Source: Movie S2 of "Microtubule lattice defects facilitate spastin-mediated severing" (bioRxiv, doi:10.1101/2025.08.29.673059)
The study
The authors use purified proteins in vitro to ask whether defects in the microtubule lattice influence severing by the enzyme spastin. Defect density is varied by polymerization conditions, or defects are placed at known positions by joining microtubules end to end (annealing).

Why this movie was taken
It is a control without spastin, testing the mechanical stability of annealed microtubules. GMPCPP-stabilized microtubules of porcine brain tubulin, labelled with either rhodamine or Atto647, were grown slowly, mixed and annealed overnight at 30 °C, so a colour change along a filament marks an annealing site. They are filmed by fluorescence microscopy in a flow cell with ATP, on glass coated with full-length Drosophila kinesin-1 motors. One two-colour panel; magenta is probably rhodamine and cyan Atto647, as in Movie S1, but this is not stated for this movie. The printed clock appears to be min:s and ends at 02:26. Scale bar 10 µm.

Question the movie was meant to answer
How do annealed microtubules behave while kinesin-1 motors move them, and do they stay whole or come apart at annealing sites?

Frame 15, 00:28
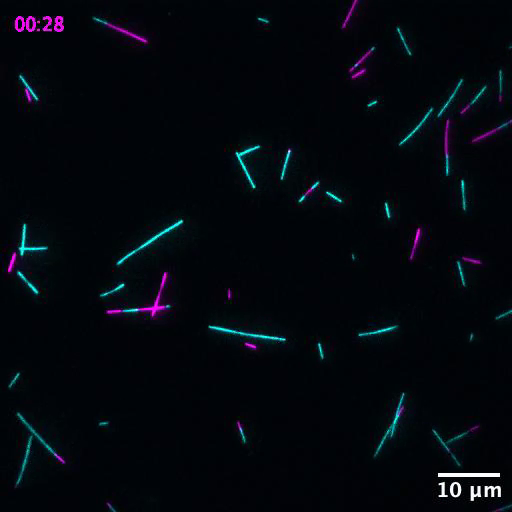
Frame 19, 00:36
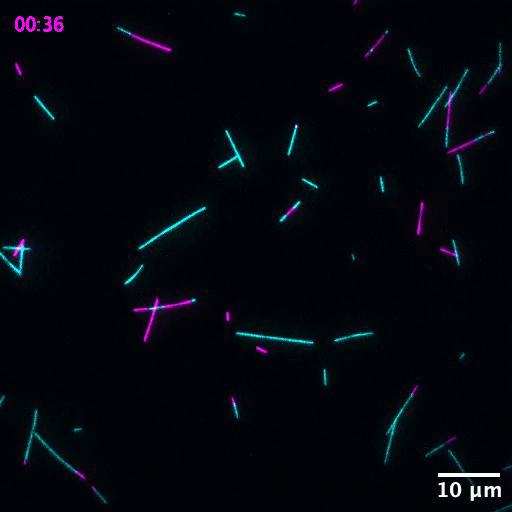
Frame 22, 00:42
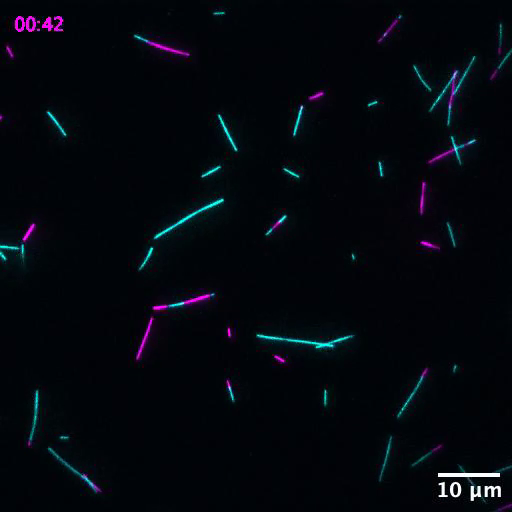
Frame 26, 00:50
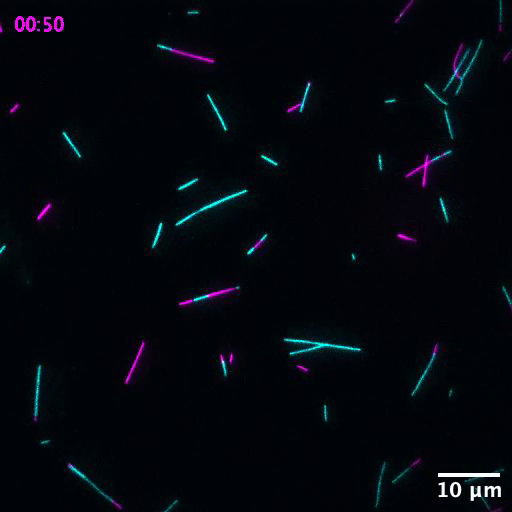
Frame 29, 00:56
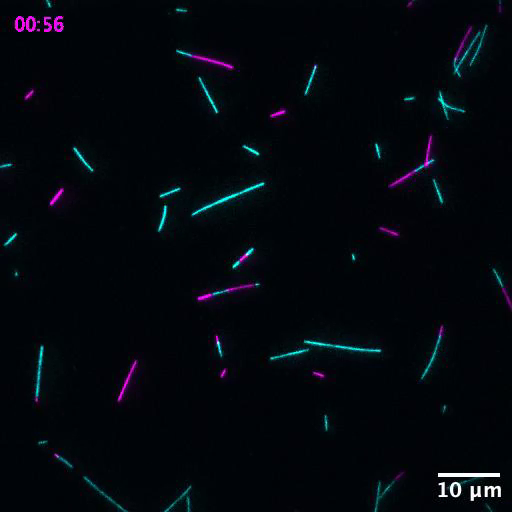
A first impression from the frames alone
A jammed microtubule comes off the motors front first while its trailing end stays held. Seen: two crossing microtubules slow together; one stops with its rear at the crossing, its front swings sideways and blurs, and it then nearly disappears. Established: in kinesin-1 gliding the minus end leads, so the trailing end is the plus end toward which motors walk. Inference: the final hold may be one or a few kinesins at or near the plus end, or trapping under the neighbour, while the front loses its motors. Most crossings here are free, so this jam is an exception that reveals how grip can fail. The lattice detaches rather than breaks, which sets a rough order of weakness: motor attachment before lattice, at least in this single-label filament.

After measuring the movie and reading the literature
Microtubule stalls in a pile-up, then peels off
In one event, a gliding microtubule stopped where four filaments met, lifted off the motor-coated glass from its front while its back end stayed in place for about eight seconds, and was then lost with no sign of having broken.

What could not be tested comes first: nothing in this movie shows which molecule held the filament, and there is one event in one gliding movie. Movie S1 has no gliding.

The event itself is real. Near the left edge, a 5.2 µm single-colour microtubule glides at normal speed until frame 18, when its trailing end stops just at a crossing. That end stays within 0.16 µm from frame 19 to frame 22. The filament keeps its 32 px length and stays straight to frame 20. Then the front dims, swings by roughly 13 degrees and fades, while the rear is sharp at frame 22 and faint at frame 23. Later spots fit a released filament drifting in and out of the illuminated layer, though their identity is assumed; the first lies farther from the pivot than the filament is long. The first reader's conditions for refutation, a mid-filament or leading pivot or shortening in focus, are not met.

The account needs widening. Four microtubules are involved: a magenta one stops for a frame, the horizontal one falls from about 6 to 1 px/frame, and the stalled filament's front touches the tail of a diagonal one as it stops. The rest of the field does not slow. The horizontal one recovers as the vertical one peels off.

The hold is not settled. The horizontal tail had passed by frame 22, which favours a surface attachment. But the magenta tail was still about 0.5 µm away, and the rear shifted and dimmed at frame 23 as the neighbours left, which favours trapping. Two isolated filaments slow without touching anything, so sticky points or inactive motors are possible, and the crossing may not be the cause.

The general mechanism is ordinary: kinesin walks towards the trailing plus end, so a held rear leaves forward motors pulling until they unbind. The claim that motor attachment is weaker than the lattice is not established; the load is unknown and this filament has no visible annealing site.

A rough census tracked 43 crossing pairs. Of 86 passages, 6 fell below half speed: three readings belong to this pile-up, one is a tracking error and two were not identified. Most tracked crossings are therefore free, but no rate is claimed.

The paper reports only smooth gliding without breakage. The nearest paper opened describes leading-tip pinning with buckling and detachment. What remains is the held tail and the unbroken exit, a small variant seen once.

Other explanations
1. Trapping by neighbours. For: mutual slowing; release within 1-2 frames of the horizontal tail leaving; magenta tail 3 px away at frame 22. Against: rear still in place after the horizontal tail had passed. As a contributor to the stall 0.6; as the final hold 0.4.

2. Leading tip blocked by the diagonal filament. For: contact coincides with stall onset and the diagonal slows. Against: no buckling; the diagonal tail is gone by frame 20 yet the filament does not restart, and it pivots about its rear. As sole cause 0.15.

3. Stall and detachment unrelated to the crossing (sticky spot or motor-poor patch). For: two isolated filaments also slowed. Against: four filaments slow together at one place. 0.2. Rivals 1, 3 and the preferred reading can overlap.

4. Breakage or end loss. Against: length 32 px before and during the stall, no gap, no fragment left gliding. 0.03.

5. Defocus, bleaching or repeated frame. Against: adjacent filaments stay sharp, field speed constant, all consecutive frames differ. 0.01.

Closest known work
Nearest opened: PMC9719553 (passages). Taxol-stabilised microtubules gliding on kinesin-1; the leading tip pins, the filament buckles, spirals or fishtails, and the curved part detaches from motors. Same: pinning and detachment from motors without severing enzymes. Left as new: here the trailing end is held, the filament stays straight and comes off without visible breakage, in a pile-up (1 event).
PMC6510761 (opened, passages): motor spacing and attachment times by FLIC height imaging; motors detach and reattach. No trailing-end release in the passages read.
PMC12056559 (opened, passages): simulated end-pinned filaments; the pinned end is opposite the free plus end, the reverse of this case.
Bassir Kazeruni et al. 2020 Langmuir, on microtubule detachment in gliding assays: seen only as a reference in PMC9719553; search found no open copy, not opened. By title it may be closer than any paper opened, so novelty is uncertain.
Howard, Hudspeth and Vale 1989 (cited in PMC9719553, not opened): movement by single kinesins; pivoting about one motor is recalled, established knowledge.

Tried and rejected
Global pause or frame artefact: rejected.
Loss/gain scan: many flags near edges, overlays or fast end passages. Frame 61 loss was my clock mask, frame 20 loss the scale-bar mask, tracker end at frame 82 a mis-track. The remaining small flags were not each inspected.
Crossing census: 43 tracked pairs, 86 filament passages, 6 with a minimum speed ratio below 0.5. Four of the six were listed: three in the pile-up (the magenta filament counted twice; the target's values are tracking failures after blur) and one mis-track. The other two were not listed, because missing values disturbed the sorting, and were not identified. The horizontal filament's stall was missed by the tracker at the edge. So the census is rough and no stall rate is given.
Stall scan of all tracks: 12 of 69 tracks flagged: 2 in the pile-up, 2 under overlays, 1 mis-track, 2 real slow-downs of isolated filaments, 5 with no evident stall by eye.
Opening-frame gap near (285,265): looks like two oppositely gliding overlapping filaments; not used.
Brightness along the blurred filament was not converted to tilt: 8-bit scaling, motion blur and compression.

